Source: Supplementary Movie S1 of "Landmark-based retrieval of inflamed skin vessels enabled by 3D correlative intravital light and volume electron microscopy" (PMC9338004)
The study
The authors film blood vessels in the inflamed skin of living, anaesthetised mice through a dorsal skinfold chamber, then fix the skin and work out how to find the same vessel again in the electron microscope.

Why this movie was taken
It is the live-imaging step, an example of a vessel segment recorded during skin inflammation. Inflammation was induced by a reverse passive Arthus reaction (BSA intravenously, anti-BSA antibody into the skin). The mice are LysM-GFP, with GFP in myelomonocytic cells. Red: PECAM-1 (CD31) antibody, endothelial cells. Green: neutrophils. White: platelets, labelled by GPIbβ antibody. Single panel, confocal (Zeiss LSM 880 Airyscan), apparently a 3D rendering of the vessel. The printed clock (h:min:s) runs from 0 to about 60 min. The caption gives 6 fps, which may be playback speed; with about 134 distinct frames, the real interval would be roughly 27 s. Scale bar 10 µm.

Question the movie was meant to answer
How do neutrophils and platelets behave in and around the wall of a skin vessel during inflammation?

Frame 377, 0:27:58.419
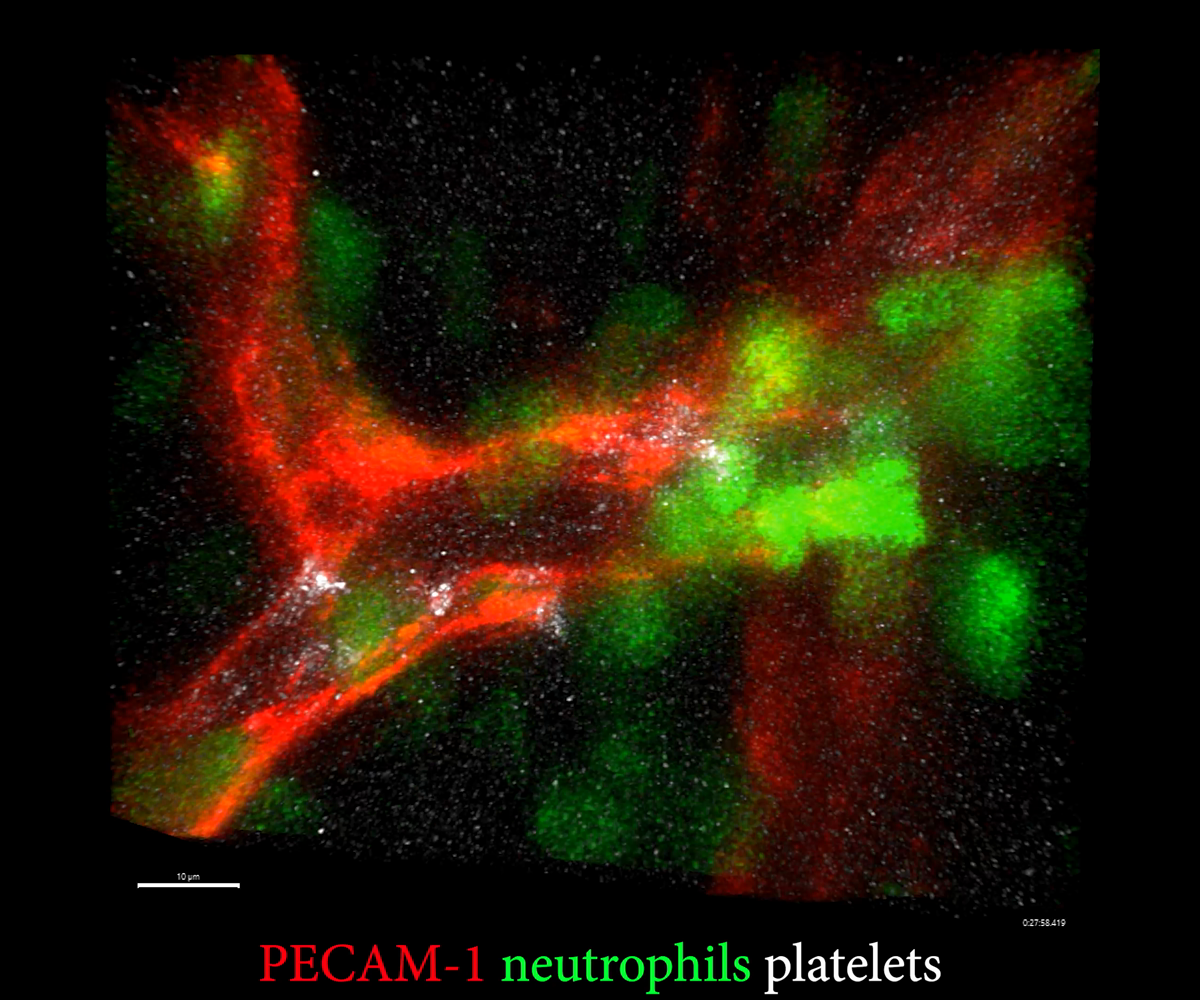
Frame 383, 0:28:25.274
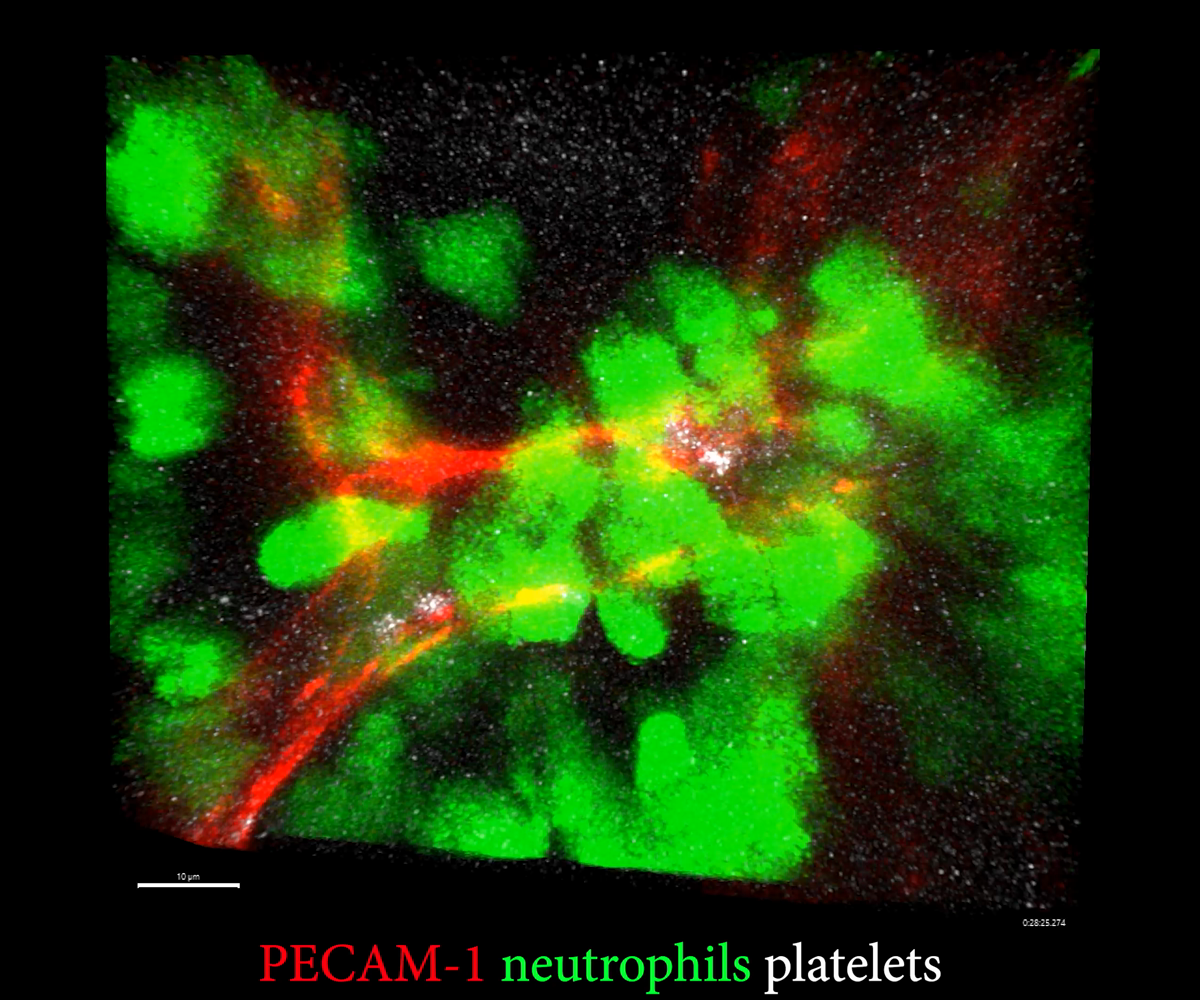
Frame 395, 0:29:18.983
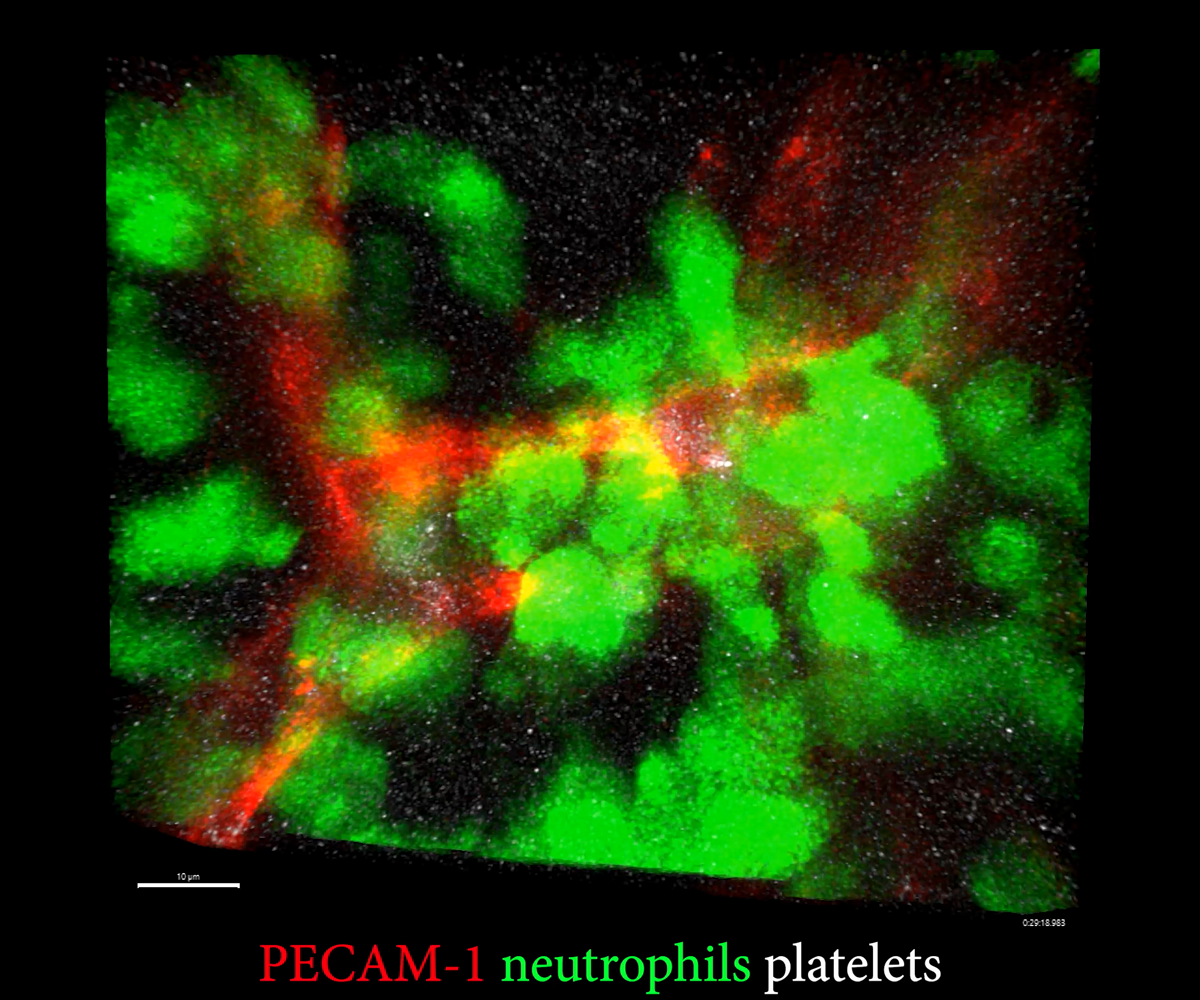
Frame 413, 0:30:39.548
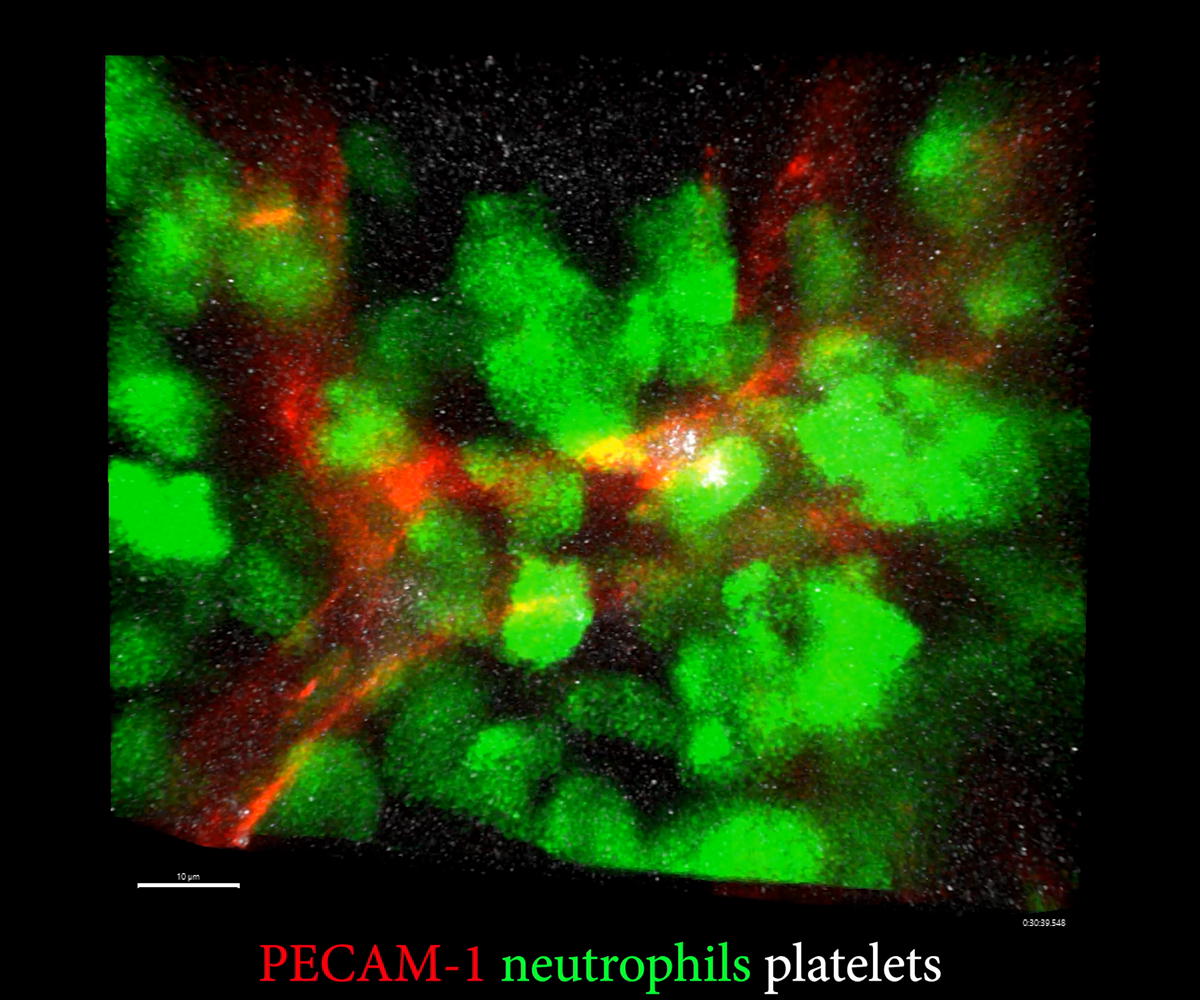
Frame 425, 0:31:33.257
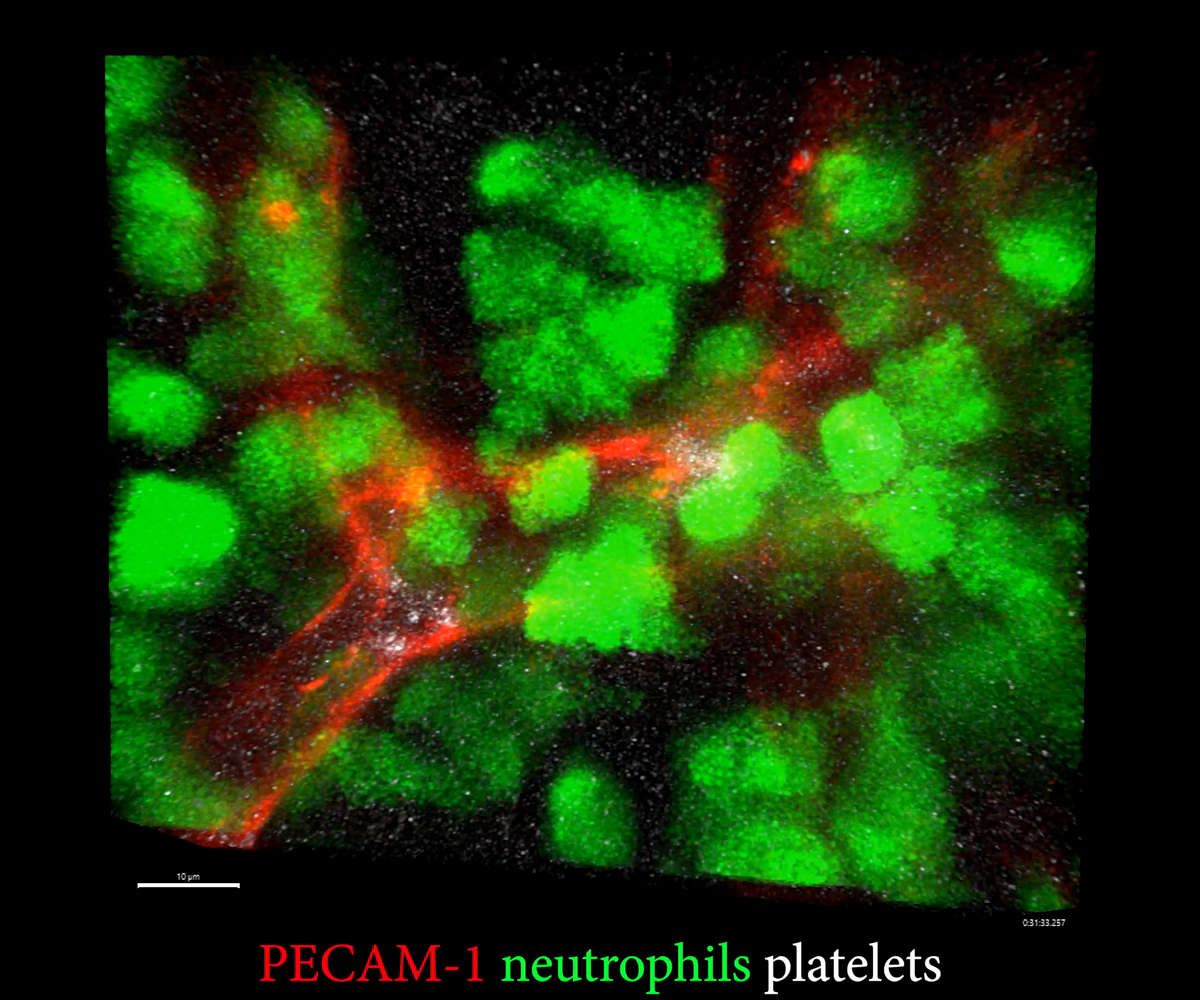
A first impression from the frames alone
A leukocyte's last wall contact coincides with a platelet patch that was there before it appeared. In frames: at 27:58 a dense GPIbβ patch sits at the meeting point of PECAM-1 lines. At 28:25 a GFP-positive cell covers this corner. At 28:52 its body is outside and its narrow rear points exactly to the re-exposed patch. By 29:18 the cell is clear and the patch is diffuse. The body outside at 28:52 has a waist, so it could be two cells in file. Established: platelets can guide neutrophils to exit sites through P-selectin–PSGL-1 and can plug exit sites. Inference: platelets may mark a weakened corner before the crossing and scatter once the rear lets go. The visibility jump at 28:25 means the leukocyte may have been there unseen at 27:58, so the order is not secure.

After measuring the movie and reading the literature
Platelets at the spot a neutrophil leaves
In the one exit measured, a white blood cell left an inflamed skin vessel at a branch corner while a platelet cluster lay at the point its tail was leaving, but the cluster seen there a minute earlier was centred about 5 micrometres away, so the film does not show that platelets marked the exit beforehand.

Two tests the claim needs could not be run: depth sections, because the movie is a rendering, and a platelet score of every exit against control points. What follows rests on 1 exit.

At one corner of an inflamed skin venule a GFP-positive leukocyte leaves the vessel in about a minute. It straddles the PECAM-1 line, then lies outside joined to the wall by a thin tail, then is free and rounds up. Its projected area hardly changes, so it is most likely one deformed cell.

The tail does end on a dense platelet patch. Over 134 volumes the tail point exceeds 100 in this one only (179, against 15 before and 28 after).

That the patch was there beforehand is not shown. The vessel shifts about 4.3 um between 27:58 and 28:25. Once corrected, the earlier patch is centred about 5.8 um from the tail patch (4.6-6.6 um over registration windows). Its place is empty one volume before, and empty again at 28:25 although mostly uncovered. Platelet clumps here change place from volume to volume.

Several results go against my reading. The earlier patch is broad and nearly touches a second small patch at 28:52 (2.6 um between centres), so a loose link with the corner before the tail stage remains; two of the four dense volumes near this corner, of 134, flank the exit. Bright cells suppress platelet signal in places, so a patch under the cell at 28:25 is not excluded. Median green jumps more than tenfold at 28:25 while red falls, so the cell may have been in the wall unseen earlier. Roughly a quarter of bright wall pixels lie within 1 um of some patch at these times, which keeps chance a serious rival. Other exits looked mixed by eye.

The best account, at under even odds, is that platelets gather at the opening as the cell leaves. Seen: overlap in projection and its timing. Untested: contact, sealing or guidance. The authors describe 'subsequent single-platelet binding' in this venule and refer to a companion paper, which I could not read, for platelets crossing the basement membrane. Their Fig. 1a shows this vessel without marking an event. The opposite order, platelets first, is published with depletion and blockade (PMC4859536). The other movie is electron microscopy and cannot test timing.

So this is one clear picture of a known association that does not separate guidance from sealing or from chance. The deciding test is a platelet score at every exit in depth-resolved, vessel-tracked stacks.

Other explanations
(1) Chance meeting of moving platelet clumps with an exit: about 30%. For: patches change every 27 s; about 20-28% of bright PECAM-1 pixels lie within 1 um of a patch and 26-39% within 2 um at frames 361-391. Against: at this corner a dense patch is rare, blue above 100 in a box of about 3 um either side in 4 of 134 volumes (377, 389, 607, 661), though the place was chosen after the fact.
(2) Platelets mark the corner before exit (first reader, pathfinder model): about 15%. For: dense patch at the same junction 54 s before the tail stage, nearly touching the second 389 patch; 2 of the 4 dense volumes flank this exit. Against: centre 4.6-6.6 um from the tail patch, absent at 371 and not seen at 383 although mostly uncovered; the crossing may already have begun unseen at 377, making that patch 'during'.
(3) Projection only, with cell tail and platelets at different depths: about 10%. Not testable; the tail crossing the PECAM-1 line where the patch lies is weak evidence against it.

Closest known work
Nearest paper opened: PMC4859536 (Platelets Guide Leukocytes to Their Sites of Extravasation, 2016; passages read). Platelets adhere at venular endothelial junctions before leukocytes, and neutrophils leave in groups from these hot spots in cremaster. Same: platelets at a junctional exit site. Different: there platelets come first, with depletion and blockade; here the earlier patch is not at the same point. Left as new: only the timing of one event, platelet signal peaking in the volume where the tail is in the wall.
PMC9338004 (source, opened): same vessel, platelet binding described as following diapedesis; this event not described.
Currie et al. 2022 and Braun et al. 2020 (cited by the source for platelets crossing the basement membrane and sealing leaks): not found in the searches, not read. Single platelets sealing neutrophil-made breaches by GPVI (recalled from memory): no such paper returned, not read.
PMC8329926 (not opened, abstract opening): platelet and red cell extravasation in inflamed corneal venules.
PMC6456621 (not opened, abstract opening): preferred neutrophil exit sites, no platelet element in the opening.

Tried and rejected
One patch persisting 377->389 in place: not supported after registration, but a hidden or shifted patch is not excluded. Two cells in file: made unlikely by constant projected area and the later single round shape. Settling by rendering mode whether a patch was hidden at 383: failed, speck suppression is uneven. Random wall-point null: came out against a special association, 20-39%; it pools all bright PECAM-1 pixels and is not depth resolved, and it sampled held file frames. Tracked-corner test: rarer (4 of 134) but post hoc, and the tracker can drift far from frame 389. Scoring other exits: by eye only, mixed, not counted. Looking for the cell at 377: no green above background in its footprint, but the display jump makes this uninformative.

